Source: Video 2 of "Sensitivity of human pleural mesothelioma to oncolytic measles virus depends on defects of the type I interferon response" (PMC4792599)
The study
The authors expose human malignant pleural mesothelioma cell lines, established from patients' pleural effusions, and some healthy primary human cells to the attenuated Schwarz vaccine strain of measles virus, and compare infection, viral replication and cell survival.

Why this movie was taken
It is one of a set of time-lapse films of individual cell lines. Cultured cells were infected with recombinant measles virus encoding eGFP at a multiplicity of infection of 1. Single panel: transmitted light (grey-green) shows all cells; bright green is eGFP made from the viral genome in infected cells. 10x objective; the methods give one image every 15 or 30 min. The printed clock runs from 00:00 to 005:00:00, read here as days:hours:minutes (5 days, about 30 min per frame over 241 frames). No scale bar is visible.

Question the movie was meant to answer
Does viral eGFP appear in these cells, when and in how many, does it spread, and what happens to the shape and survival of green and non-green cells?

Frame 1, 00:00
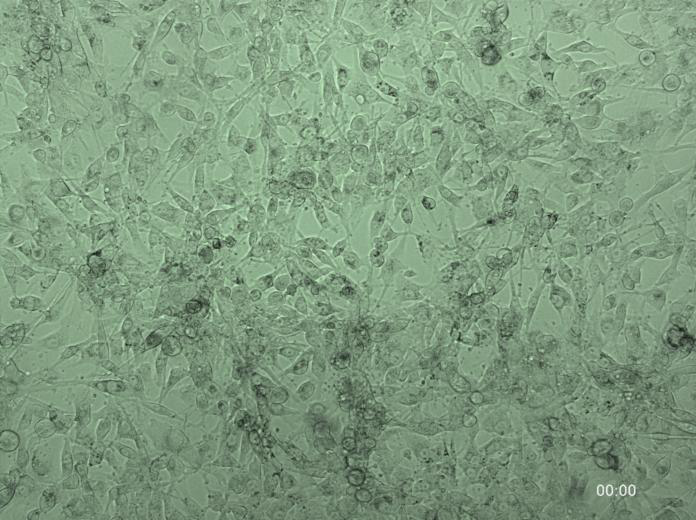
These are malignant pleural mesothelioma cells, probably Meso52, tumour cells of the lining around the lung grown from a patient's effusion. Most are attached and spread as spindle-shaped or polygonal cells, many touching through long processes, with some bare substrate between them. Others are rounded or piled into clumps with granular debris; these could be dividing, loosely attached or already dying, and one frame cannot separate these, so some background death may precede any viral effect.

From other work, Schwarz measles virus enters mainly through CD46, which tumour cells often overexpress, and also through nectin-4 or CD150 where present. Its H protein binds the receptor and F fuses virus with cell. The RNA genome is then transcribed and copied in the cytoplasm, so eGFP reports viral gene expression, not mere binding or entry. H and F on an infected cell's surface can fuse it with neighbours into a syncytium, while a type I interferon response can halt replication and protect nearby cells.

At a multiplicity of 1, random delivery would give about 63% of cells at least one infectious unit. No cell shows distinct eGFP above the even background, and I see no clear syncytium, as expected if infection has only just begun. The test is whether these cells permit replication, spread and killing.

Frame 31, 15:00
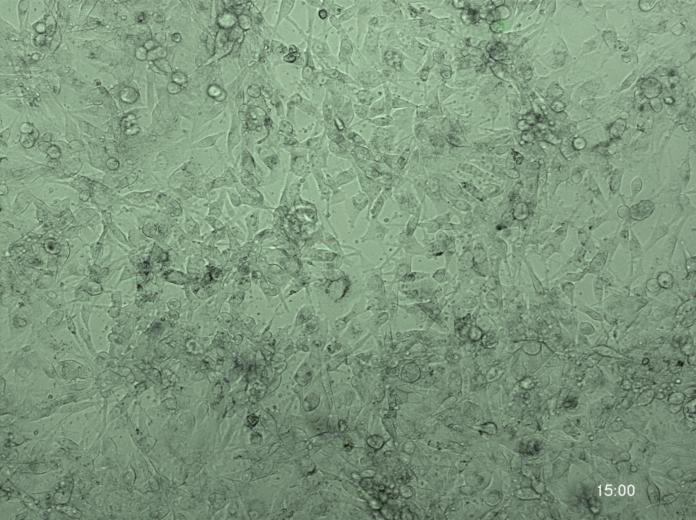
Viral gene expression is only now reaching detectable levels. A faint eGFP signal has appeared beside a clump of rounded cells at the upper edge of the culture; it is first distinct at about 14 h and slowly strengthens by 15 h. Entry, transcription of the viral genome and eGFP folding all have to come first, so a delay of this order fits a new infection. One weak site says little about how many cells are infected, since others may hold replicating virus below detection, may have blocked it, or may never have been entered.

Most cells stay spread and motile. They crawl, extend and retract processes, and rearrange the clumps and gaps between them, so the culture remains active. Rounded cells and clumps persist and change places, but they were there from the start and nearly all lack eGFP, so they are probably dividing, loosely attached or dying independently of the virus. No clear syncytium or widespread cell loss is visible, so spread and killing remain untested.

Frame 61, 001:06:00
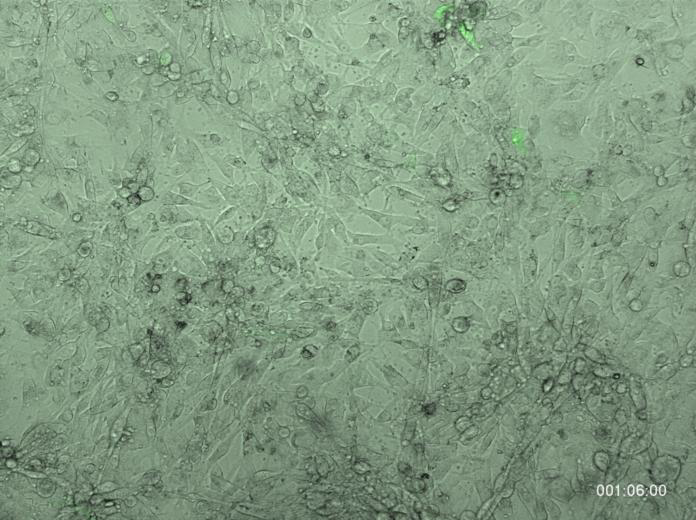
Viral gene expression is strengthening in the first site and starting in others, but still in only a handful of cells. At the upper clump, eGFP rises gradually and is bright by now (30 h), as expected when new genome copies serve as templates for more viral mRNA. A second cell beside it turns positive from about 23 h. It rounds up and blebs at 26:30 to 27 h, then stretches out again by 30 h, so rounding with strong expression is here reversible rather than death.

Weak signals also appear far from this clump: left of centre from about 21 h, at the lower edge by about 24 h, and from 25:30 in a now bright cell to the clump's lower right. A rounded cell in a cluster at upper left follows. Their separation favours independent infections with different delays over cell-to-cell spread from one focus, though released virus could contribute. The second cell at the clump could be local spread, but it keeps its own outline, so no syncytium is resolved.

The positive fraction is far below 63%, so many cells probably block the virus, escaped entry or express it below detection. Most non-green cells stay spread and motile, with no widespread loss.

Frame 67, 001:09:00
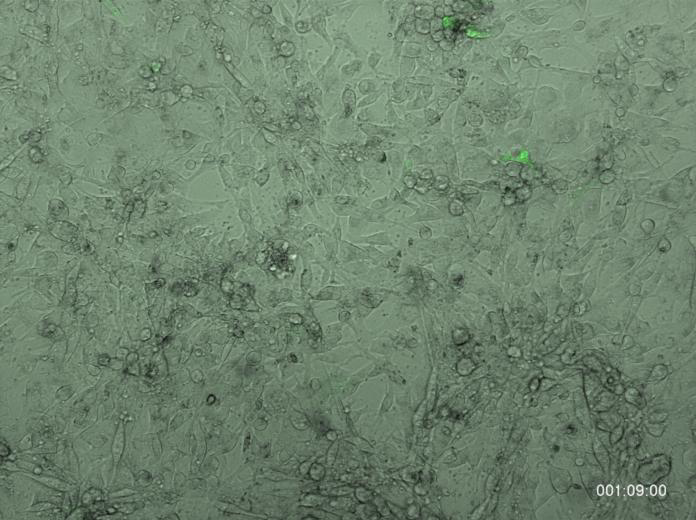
Infection advances little over these three hours; the infected cells stay few and alive, while cells without detectable eGFP both die and divide. The bright cell below and to the right of the upper clump crawls toward a cluster of rounded cells, compacts by 32:30, then extends again. At the upper clump, an elongated eGFP-positive cell swings round but keeps its shape. Strong viral expression therefore still leaves the cytoskeleton working. Faint sites persist without clear spread, and the cluster at upper left looks weaker, though the whole image has also darkened.

Near the centre, a large rounded cell becomes granular over about an hour, then breaks into a knot of blebs, which suggests apoptosis. It shows no distinct eGFP, so background death is likely, but abortive or undetected infection is possible. To its lower right, another cell takes a different course: it is a large sphere at 32 h and two smaller, touching bodies by 33 h, consistent with mitosis. Small rounded cells can therefore come from division as well as death.

A large clear sphere appears briefly beside the upper clump, perhaps a ballooning cell; it is not evidence of a syncytium.

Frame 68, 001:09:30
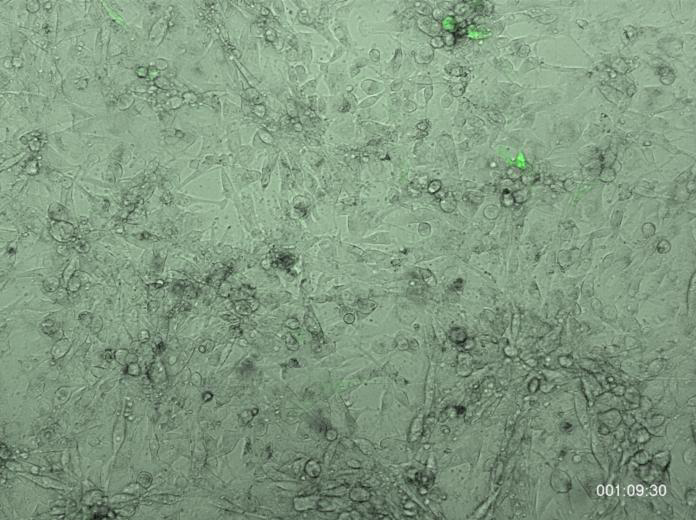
Viral expression persists in the same few cells, while the dying cell near the centre moves to a later stage of death. Its knot of blebs collapses into a smaller, dark, compact mass, consistent with late apoptosis and fragmentation. It still shows no distinct eGFP, so the cause remains unresolved.

The infected cells survive this step. The bright cell beside the right-hand cluster draws into a compact triangular shape, and the upper clump keeps one rounded and one elongated eGFP-positive cell. At upper left, two adjacent rounded cells again carry clear signal, so the weakening I noted there was probably not loss of expression. Very faint patches below the centre could be cells starting viral expression, but the image has also brightened and they need to persist.

Loosely attached and spread cells keep rearranging, but the culture as a whole changes no more in this half hour than in those around it, so there is no surge in motility to attribute to the virus. No clear syncytium is visible.

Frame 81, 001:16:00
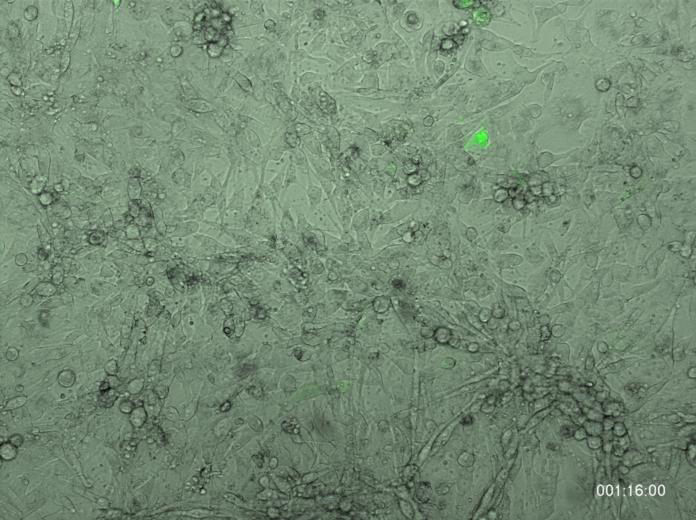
Viral gene expression continues in a sparse set of cells, which change shape but do not clearly ignite their neighbours. The bright cell leaves the right-hand cluster, elongating, spreading thin and then gathering around a bright centre with a skirt of lamella. It dims when spread and brightens when compact, so cell thickness probably explains part of its changing signal. At the upper clump, the eGFP-positive cell that was elongated is now rounded. This could be early cytopathic effect, but division or weaker attachment could look the same.

The faint patches below the centre persist, which favours real, weak viral expression there. The upper-left site still held a rounded positive cell at 39 h but has no distinct signal now; the cell may have died, detached or moved away.

The dead cell near the centre disperses into debris. Non-green cells gather into tighter clumps, especially at lower right, where stretched cells radiate from a dense band, suggesting adhesion and traction. Those clumps still contain separate cell outlines, so they are aggregates, not clear syncytia.

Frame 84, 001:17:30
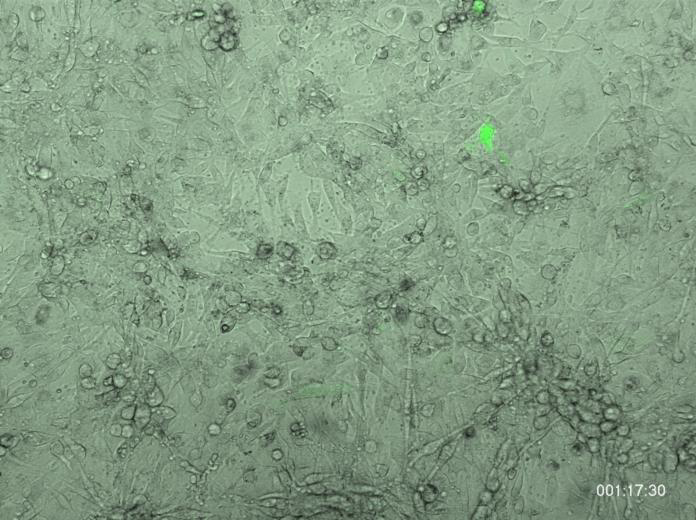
An infected cell now probably dies, while infection elsewhere advances slowly and other cells keep rearranging and probably dividing. At the upper clump, the eGFP-positive cell that had rounded up turns dimmer and more granular by 40:30, and by 41 h its signal is gone, leaving dark granular material beside its still bright neighbour. Rounding followed by loss of eGFP within half an hour fits late cytopathic death with rupture.

Just left of the weakly positive cells below the centre, a cell without distinct eGFP rounds up by 41 h and half an hour later appears as two apposed halves, consistent with mitosis and cytokinesis.

The brightest infected cell contracts, then elongates again, so it remains contractile. A small, weakly positive cell or fragment emerges from the cluster below it and approaches it. Since signal was already faint in that cluster, this looks more like movement than new transmission. Below the centre, two faint patches become one long streak; cell stretching or overlap would explain this as well as fusion.

The rounded cells of the right-hand cluster flatten and the upper-left clump loosens, so aggregation is partly reversible, unlike syncytium formation.

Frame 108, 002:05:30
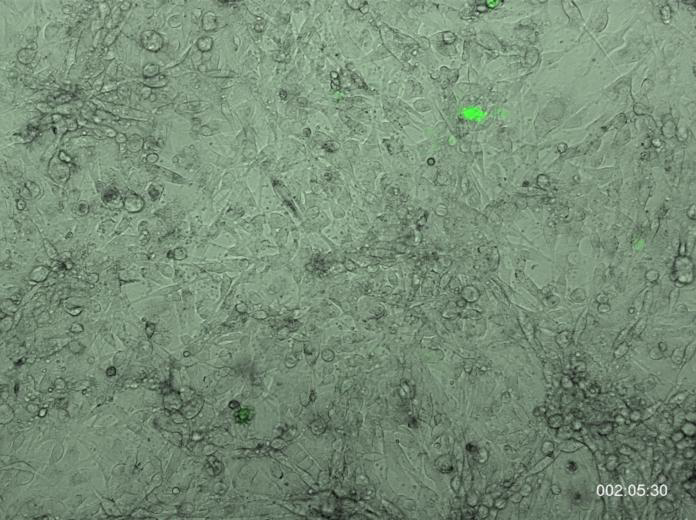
More infected cells round up, and another probably dies, yet expression still does not sweep through the culture. The streak below the centre shortens by 43:30, then between 43:30 and 44 h recoils into a compact, granular, blebbed body that keeps its eGFP. This remnant shifts a little to the left, darkens and hardly moves for the next eight hours. Abrupt retraction with no respreading is a likely cytopathic effect, with eGFP still held inside the dying cell. At far right, a faint elongated cell also becomes compact, while a weakly positive cell above the centre rounds up and travels, so rounding alone does not mean death.

The brightest cell repeatedly reshapes itself and survives. Faint signals appear beside it from about 49:30; these could be new local infection, or its own thin lamella and cells that were already weakly positive. A positive cell at the left edge comes and goes, probably crossing the field boundary. Non-green cells still cover the substrate, dispersing some clumps and building others, with no clear syncytium.

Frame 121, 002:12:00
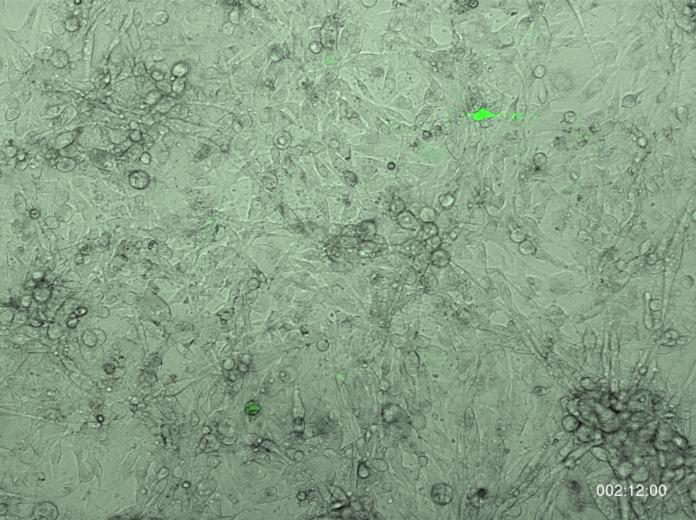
Viral expression widens slightly but stays weak outside one cell, while the non-green cells actively pull themselves into aggregates. Faint, broad eGFP patches appear below the brightest cell and below the centre, and recur over the last few hours; from about 58:30 another very faint signal starts left of centre. These are probably thin, spread cells with low viral expression; late-starting infections or local spread would both fit, and no patch has visible fusion boundaries. The brightest cell, still contractile, keeps alternating between compact and elongated.

The positive cell at the upper edge is lost between 55:30 and 56 h, and the faint compact one at far right is gone by 54:30; death, exit from view or fading are all possible. The dark eGFP-positive body below the centre rounds into a more compact outline without dispersing, so death remains probable but unproven.

At lower right, the loose clump steadily tightens into a dense mass with stretched cells radiating from it, and a smaller one gathers at the left edge. Both lack clear eGFP, so contraction and cell–cell adhesion explain them better than viral fusion.

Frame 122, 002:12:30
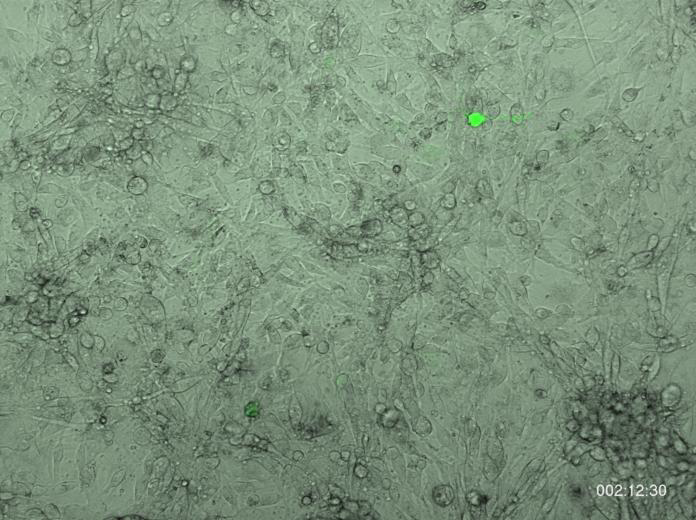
Viral expression does not visibly spread in this step, while the non-green cells go on rearranging. The brightest infected cell contracts from a pointed, elongated shape to a compact one, continuing its reversible cycle. Faint eGFP still extends from its right side to the lower edge of an oval cell; this could be a thin process passing that cell or weak expression in the neighbour, and it doesn't establish fusion. The broad faint patch below and to the left of the bright cell persists, supporting a thin, weakly expressing cell.

The central cluster changes from separate rounded cells into a tighter, branching band, and the rounded pair to its right flattens, consistent with adhesion and respreading. Meanwhile the dark eGFP-positive body stays put, as expected of an inactive remnant. The whole culture changes about as much as in any other half hour, so this is its ordinary remodelling rather than a response to the virus. The dense lower-right aggregate still shows separate cell outlines and no clear eGFP.

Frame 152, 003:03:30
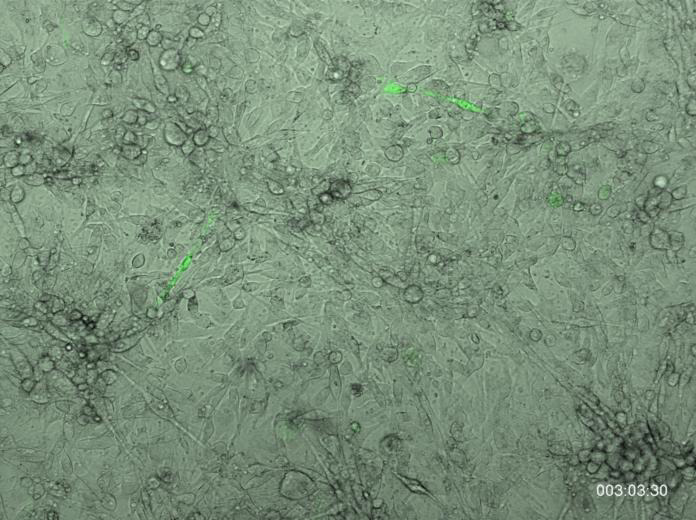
Infection finally gains some ground, through late-starting cells rather than a spreading front. Left of centre, faint patches become a thin streak by 65 h and a clear spindle by 67:30, and their eGFP rises about ninefold between 60:30 and 72:30. Viral expression is therefore building in an elongated cell far from the brightest one. This could be slow primary infection or virus released elsewhere; fusion is unproven.

The brightest cell elongates from about 69 h. Between 71:30 and 72:30 a body to its left becomes strongly positive while the main body dims, and a thin strand joins them again by 74 h. Their summed eGFP hardly changes, so existing cytoplasm is being redistributed rather than new virus expressed. One cell stretching into two lobes fits best; transfer into a touching neighbour is possible.

The dark eGFP-positive body breaks into a bright lump and dark fragments from about 71 h and fades over the next hours, consistent with slow final lysis. A second granular positive body, below the centre, appears by 63:30 and later fades, probably another infected cell dying. Right of centre, a further cell brightens and rounds by 75:30. Non-green cells still cover the substrate and draw the central band into a tight knot, so killing remains local.

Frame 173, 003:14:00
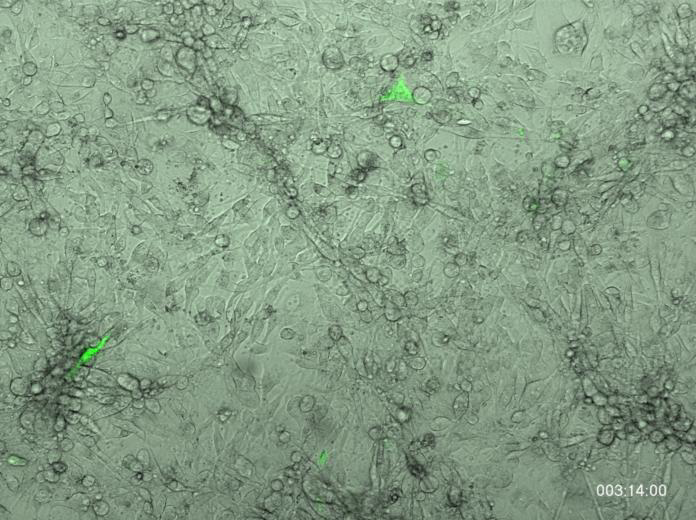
The infected spindle left of centre strengthens its viral expression and joins a contractile aggregate of non-green cells. It stays stretched until 81:30, then loses its long upper extension and recoils to little more than half its length within half an hour, keeping its eGFP. It slides toward the lower-left clump, reaching its edge by 82:30 to 84 h. It could be crawling, or being pulled by the clump's traction. This puts a strongly expressing cell against many potential hosts, yet no neighbour has clearly turned positive.

The brightest cell's two lobes become continuous at 76:30 and draw together into one elongated cell, which then shortens into a single triangle. One stretched cell recoiling fits best, though fusion of two cells isn't excluded.

Right of centre, the infected cell that had brightened and rounded shrinks by 77:30 to 79 h into a small, compact positive body and stays that way, probably dying. Small positive cells near the lower edge may be late infections or arrivals from outside the field. Above the spindle, a granular cell without eGFP breaks into debris, so death continues outside detectable infection. Non-green cells draw the central band into a long cord and still cover the substrate.

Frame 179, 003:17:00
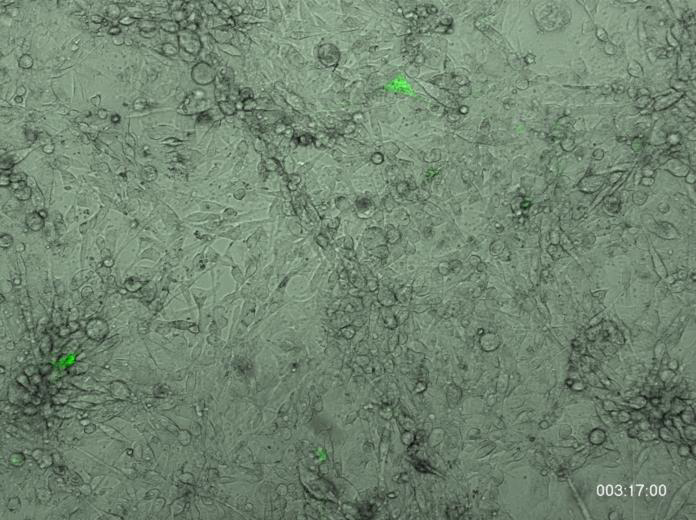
The infected spindle completes its retraction and is drawn into the lower-left clump, while viral expression still does not take hold in its neighbours. Its long processes shorten step by step, mainly around 87 h and again after 88:30, leaving a compact, bright body among the clump's non-green cells. Traction within the clump probably contributes, but this could also be cytopathic rounding. Close contact for several hours without clear new signal is too short to exclude transmission, since expression here took many hours to appear.

The brightest cell briefly sends thin processes to both sides around 86:30 to 87 h, then withdraws them and stays triangular, so it remains alive and contractile. In the right-hand cluster, rounded cells disperse around a dark, granular eGFP-positive body, the persisting remnant of the infected cell that rounded and shrank there earlier.

Non-green cells gather into a side branch from the upper cord by 88 h, while its lower end loosens into separate cells. Adhesion and traction are thus still remodelling the culture, with no clear syncytium.

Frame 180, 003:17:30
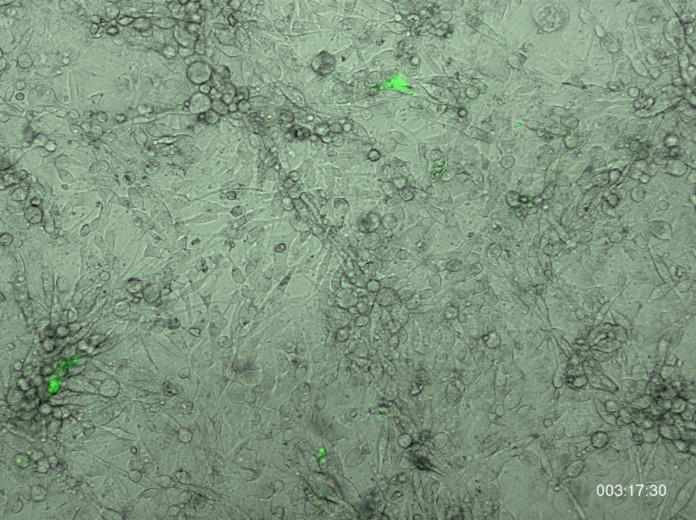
The infected cell in the lower-left clump probably re-extends: its compact eGFP signal becomes a bright body deeper among the non-green cells, with a dimmer tail reaching back to its former position. This weakens my reading of cytopathic rounding and favours reversible contraction or pulling by the clump. Fusion with a neighbour, or a second cell turning positive, could give the same outline, but no shared cytoplasm is resolved.

The brightest cell stays alive, sharpening its triangle into short processes. The dark positive body in the right-hand cluster persists, consistent with a dying cell's remnant, and no new strong focus appears.

Non-green cells at the upper cord junction become a grape-like cluster of distinct spheres, and an irregular cell there now looks large, clear and round. Loss of attachment or swelling could explain this; it isn't a syncytium. Elsewhere the cells shift about as much as in any other half hour, so the culture stays motile without any sudden change.

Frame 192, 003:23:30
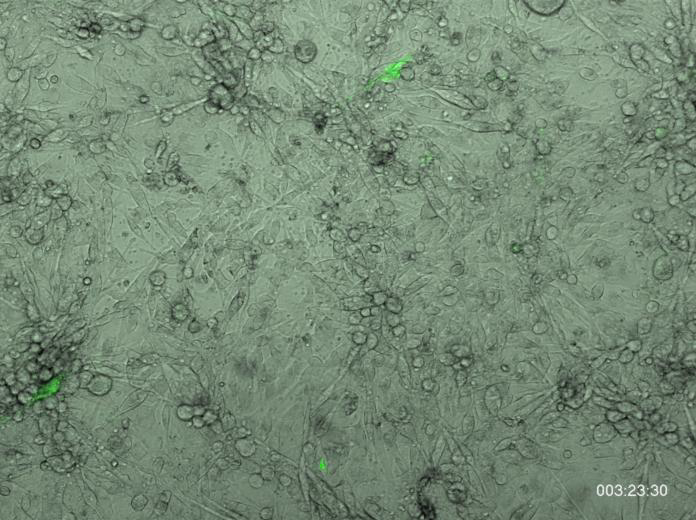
The non-green cells take their central cord apart while infection stays confined to scattered cells. The cord thins along its length and breaks by about 92:30. Cells below the break now lie spread or loosely scattered, while those above gather into the upper junction and a separate dark knot to its right. Probably traction outpaced adhesion at the cord's weakest stretch. The grape-like cluster tightens, with stretched cells radiating from it, so most of it was still living and adherent.

The infected cell in the lower-left clump shortens into a compact block by 91:30, then lengthens into a single spindle at the clump's lower right margin. This supports reversible contraction over fusion or a newly positive neighbour. The brightest cell likewise extends a process to its left, then stretches obliquely.

A weakly positive rounded cell near the right edge persists from about 91:30, perhaps a late infection, though faint signal was already nearby. The dark positive body in the right-hand cluster dims but remains. No clear syncytium or infected focus forms.

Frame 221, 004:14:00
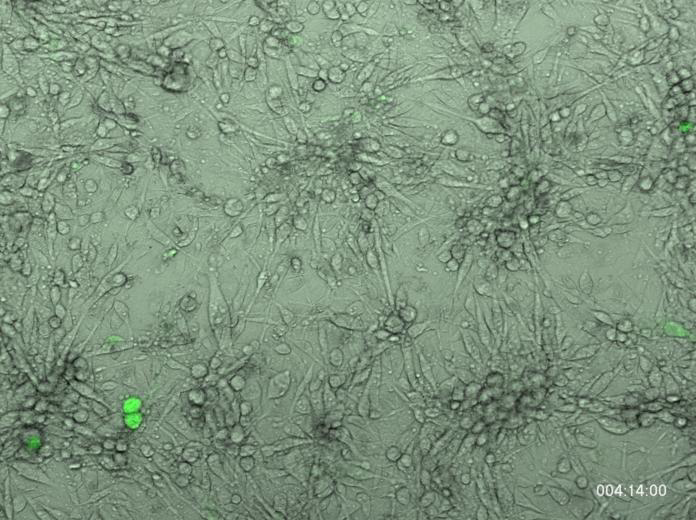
The longest-expressing infected cell finally rounds up and is probably lost, while another infected cell divides and its daughters switch on strong viral expression. The brightest cell retracts between 96:30 and 97 h into a compact, knobbly body and stays that way for about 12 h with steady signal, unlike its earlier reversible contractions. Its eGFP then falls by more than half at 109 h and is almost gone by 109:30, leaving only faint patches. So sudden a loss fits rupture with leakage of eGFP, but detachment is possible. The infected cell in the lower-left clump also compacts by 99 h, then loses over half its signal between 105:30 and 107:30, leaving a small dark body, perhaps following the same course.

Just right of that clump, a large rounded cell cleaves at 96:30 and becomes two touching daughters by 97 h, with eGFP only just detectable. Both then brighten together, more than tenfold between 98 and 107 h, and round up. The pair is therefore two sisters that probably inherited one early infection, which had not blocked mitosis. Their mother could have been infected from the clump, but that isn't shown, and a boundary between the sisters argues against fusion. A broad, faint cell at the right edge also strengthens.

Non-green cells still build aggregates with radiating stretched cells, so most of the culture survives.

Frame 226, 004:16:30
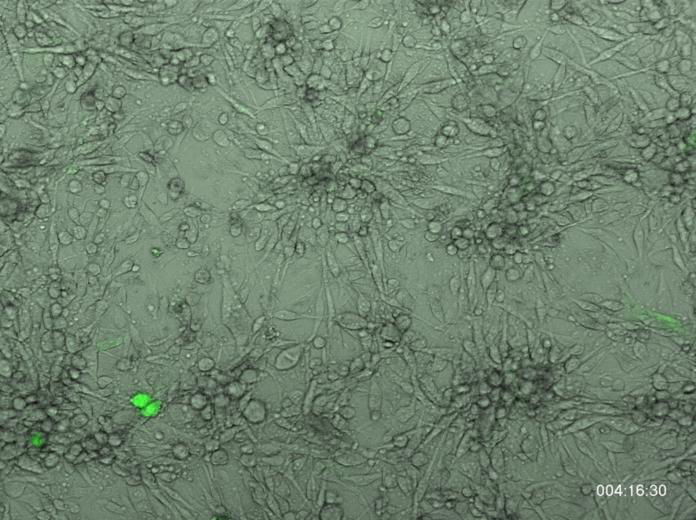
The brightest infected pair shows that rounding with strong viral expression need not be terminal. The two cells beside the lower-left clump turn together and shift away from it, then become angular by 112:30, probably as they begin to respread. The boundary between them persists, which fits closely attached sister cells better than fusion. The broad infected cell near the right edge stretches into a thin streak, so its weaker signal probably reflects spreading rather than falling expression.

A small positive cell left of centre takes another course: it compacts by 111 h and stays a tiny body, perhaps dying. The dark positive body in the lower-left clump persists. No neighbour clearly turns positive.

Among cells without detectable eGFP, one below the centre rounds up and shows a line across its middle from about 111:30, possibly a metaphase plate, though it hasn't divided. Just above it, a knot of blebs suggests apoptosis. Others tighten the central aggregate and gather a new one near the upper edge, so this population remains active.

